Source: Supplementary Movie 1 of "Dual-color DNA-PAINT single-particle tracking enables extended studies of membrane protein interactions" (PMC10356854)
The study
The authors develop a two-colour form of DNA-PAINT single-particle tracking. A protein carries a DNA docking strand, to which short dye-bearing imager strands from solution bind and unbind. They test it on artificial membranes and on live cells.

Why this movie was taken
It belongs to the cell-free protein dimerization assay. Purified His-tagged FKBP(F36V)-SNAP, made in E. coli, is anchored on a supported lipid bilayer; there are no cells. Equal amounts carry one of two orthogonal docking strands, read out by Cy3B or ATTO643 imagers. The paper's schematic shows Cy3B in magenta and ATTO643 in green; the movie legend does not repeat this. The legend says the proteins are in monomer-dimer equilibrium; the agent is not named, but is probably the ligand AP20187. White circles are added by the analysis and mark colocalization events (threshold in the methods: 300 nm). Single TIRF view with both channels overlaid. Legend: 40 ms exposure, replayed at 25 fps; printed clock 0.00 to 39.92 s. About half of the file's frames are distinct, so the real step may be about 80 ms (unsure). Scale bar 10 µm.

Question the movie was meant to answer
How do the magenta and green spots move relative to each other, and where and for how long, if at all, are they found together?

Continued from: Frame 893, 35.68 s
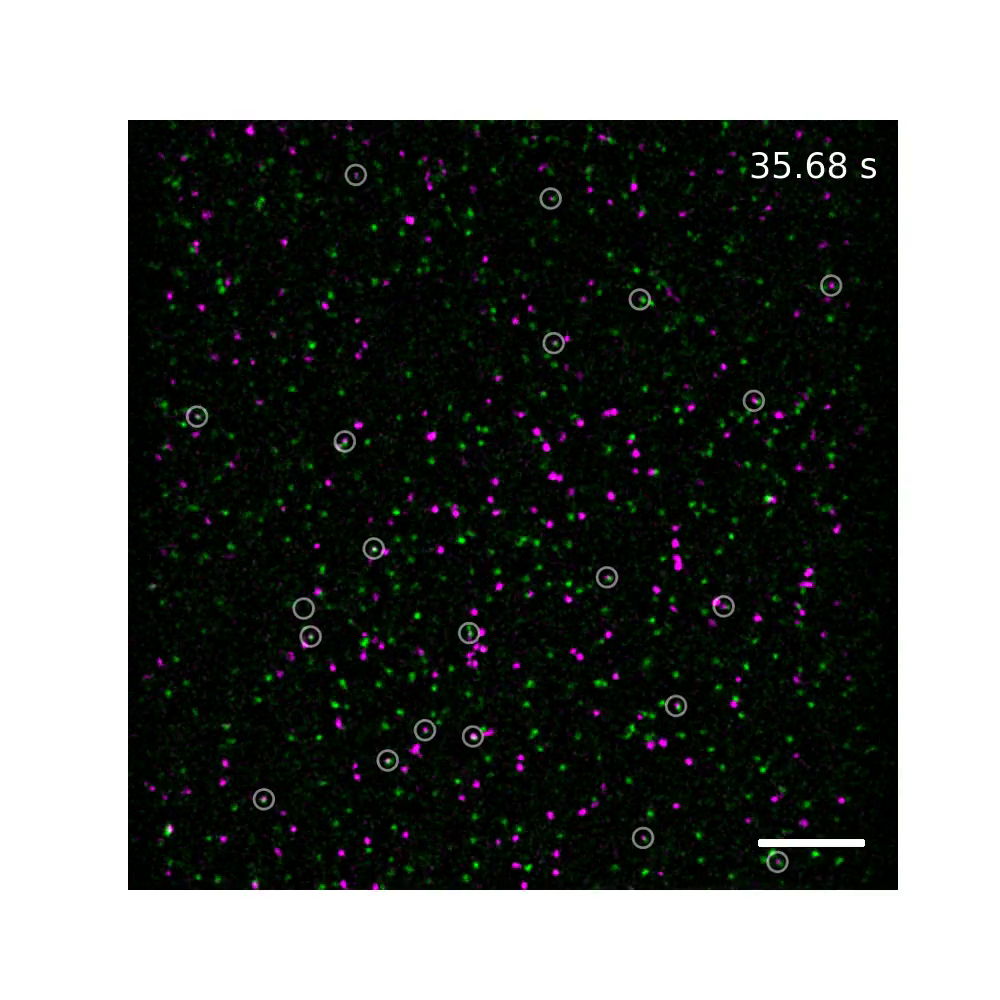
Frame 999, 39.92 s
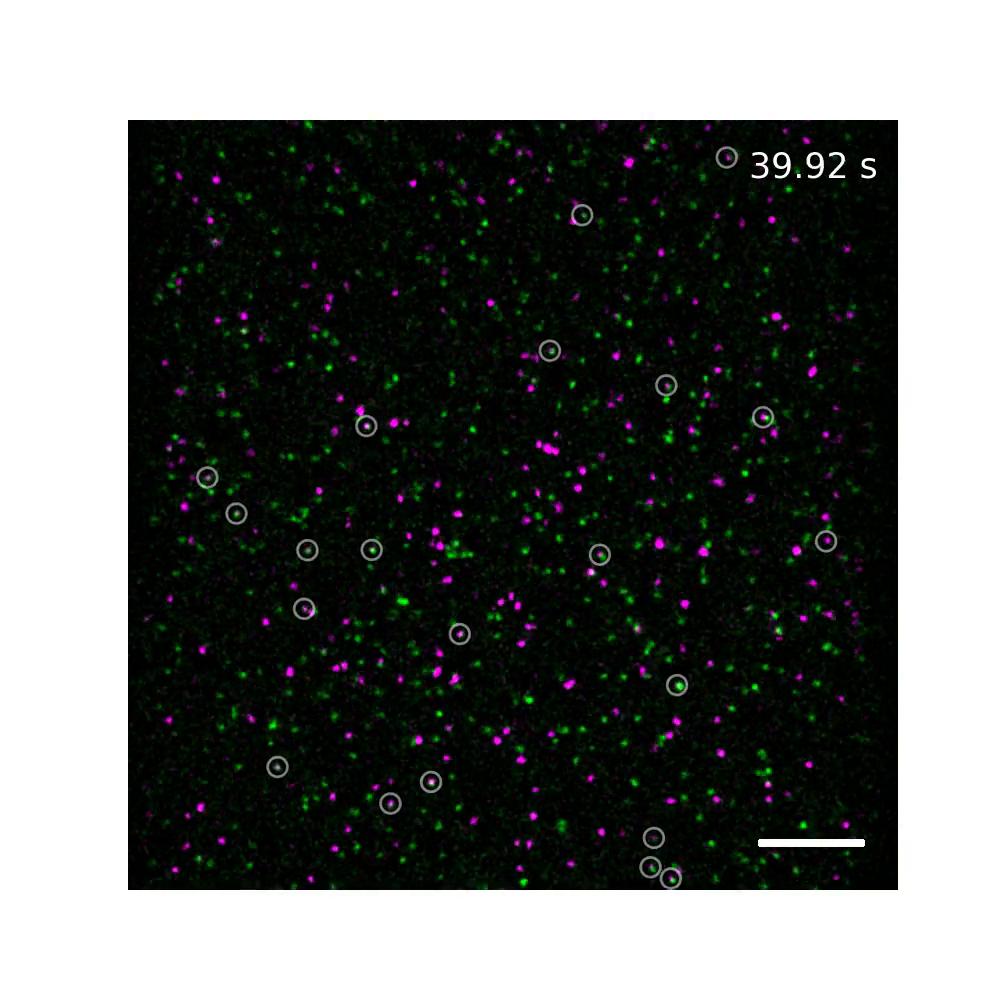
The movie ends with the bilayer still holding a minority of durable Cy3B/ATTO643 associations among reshuffling proteins. Four stand out at every sampled moment: the lower-centre pair, one just right of centre and one farther below it each roam about 2–3 µm, while one left of centre stays within about 1.5 µm. The first three fit mobile dimers; local trapping remains possible for the fourth. A bright unmarked overlap lies about 2 µm from the right-of-centre pair at the end, so a swap is possible.

Near the lower edge, two pairs close from about 4.5 to 1.3 µm by 36.40 s, then part to about 3 µm by 37.76 s, like dimers passing. One circle trail runs on from there without a missed step until 39.52 s, extending an association marked since 25.68 s to about 14 s, unless partners swapped when closest.

The nearly signal-free circle misses 37.76 s but returns to the same point, unlike a diffusing dimer. Circles swing between about 16 and 32. They average about 24 over the last 4 s, against 27–28 over the first 4 s, while detectable Cy3B spots have fallen by about a third and ATTO643 spots by about a tenth. Label loss could explain a small fall in pairs, so the movie fits equilibrium without proving it, and imager exchange and missed detections still deny a dimer lifetime.

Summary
FKBP(F36V)-SNAP is tethered to a fluid lipid bilayer, so its copies diffuse in two dimensions and meet by collision. A bivalent agent would hold two copies together until one side lets go; it is unnamed, perhaps AP20187 or the anti-SNAP antibodies named in the paper's Movie 3 legend. Only pairs carrying both docking strands, with both imagers bound, appear as joint Cy3B/ATTO643 spots.

From 0.00 to 39.92 s, most proteins reshuffled as separate spots while a minority travelled in pairs. One central pair stayed together from 0.00 to about 27.3 s, missing its circle in only 5 of 304 steps after 3.04 s; its ATTO643 signal then vanished while the Cy3B-labelled protein diffused on. A lower-centre pair was marked without a gap from 12.24 to 22.88 s, and another from 29.12 to 39.52 s. A third moved about 5.5 µm between 25.60 and 30.64 s. Pairs repeatedly passed within 1–3 µm and parted (around 7.60–9.44 s and 36.40–37.76 s). Circles ranged from about 16 to 36, averaging 27–28 in the first 4 s and 24 in the last, without lasting clusters; this is compatible with equilibrium but does not prove it.

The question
Largely answered for movement, not for lifetimes. Most Cy3B and ATTO643 spots move independently, and close encounters occur all over the bilayer with no evident preferred region. A minority share paths of several micrometres, which strongly favours binding. When one channel is displaced by several micrometres, coincidences fall to about a quarter or less and none lasts beyond about 2 s, so longer shared paths are not chance. About two thirds of circle trails last under 0.5 s, but roughly fifty outlast 4 s (a few from one fixed site), and the central pair lasts about 27 s. True dimer lifetimes remain unknown: pairs can swap partners when they meet, circles miss clear overlaps and include chance proximity, and losing a label cannot distinguish dissociation from imager loss.

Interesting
1. Detectable Cy3B spots fall steadily by about a third over 40 s (roughly 300 to 210), ATTO643 by about a tenth, and circles by about 14%. In other DNA-PAINT work, illumination destroys docking strands (PMC6321339; PMC8295357). Strand damage, imager depletion or protein leaving the bilayer could reduce detected pairs without dissociation. Confidence is moderate to high for the fall, low for its cause. Test: vary laser dose and exchange imagers.

2. Some pairs roam several micrometres while others stay within 1.5 µm, and one marked site holds the same point to within about 0.2 µm from 0.08 to 39.92 s, circled in about 390 of 500 steps with almost no signal. Bilayer defects may trap proteins; this site may be a stuck speck or spurious. Confidence: moderate for uneven mobility, low for its cause. Test: analyse diffusion per track, and image protein-free bilayers.

3. Cy3B patches form and disperse within about half a second (6.88, 13.12, 21.04 s), assembling from and breaking into separate mobile spots where the steps are clear. Chance crowding is likelier than oligomers or debris. Confidence is moderate. Test: repeat without the dimerizing agent.

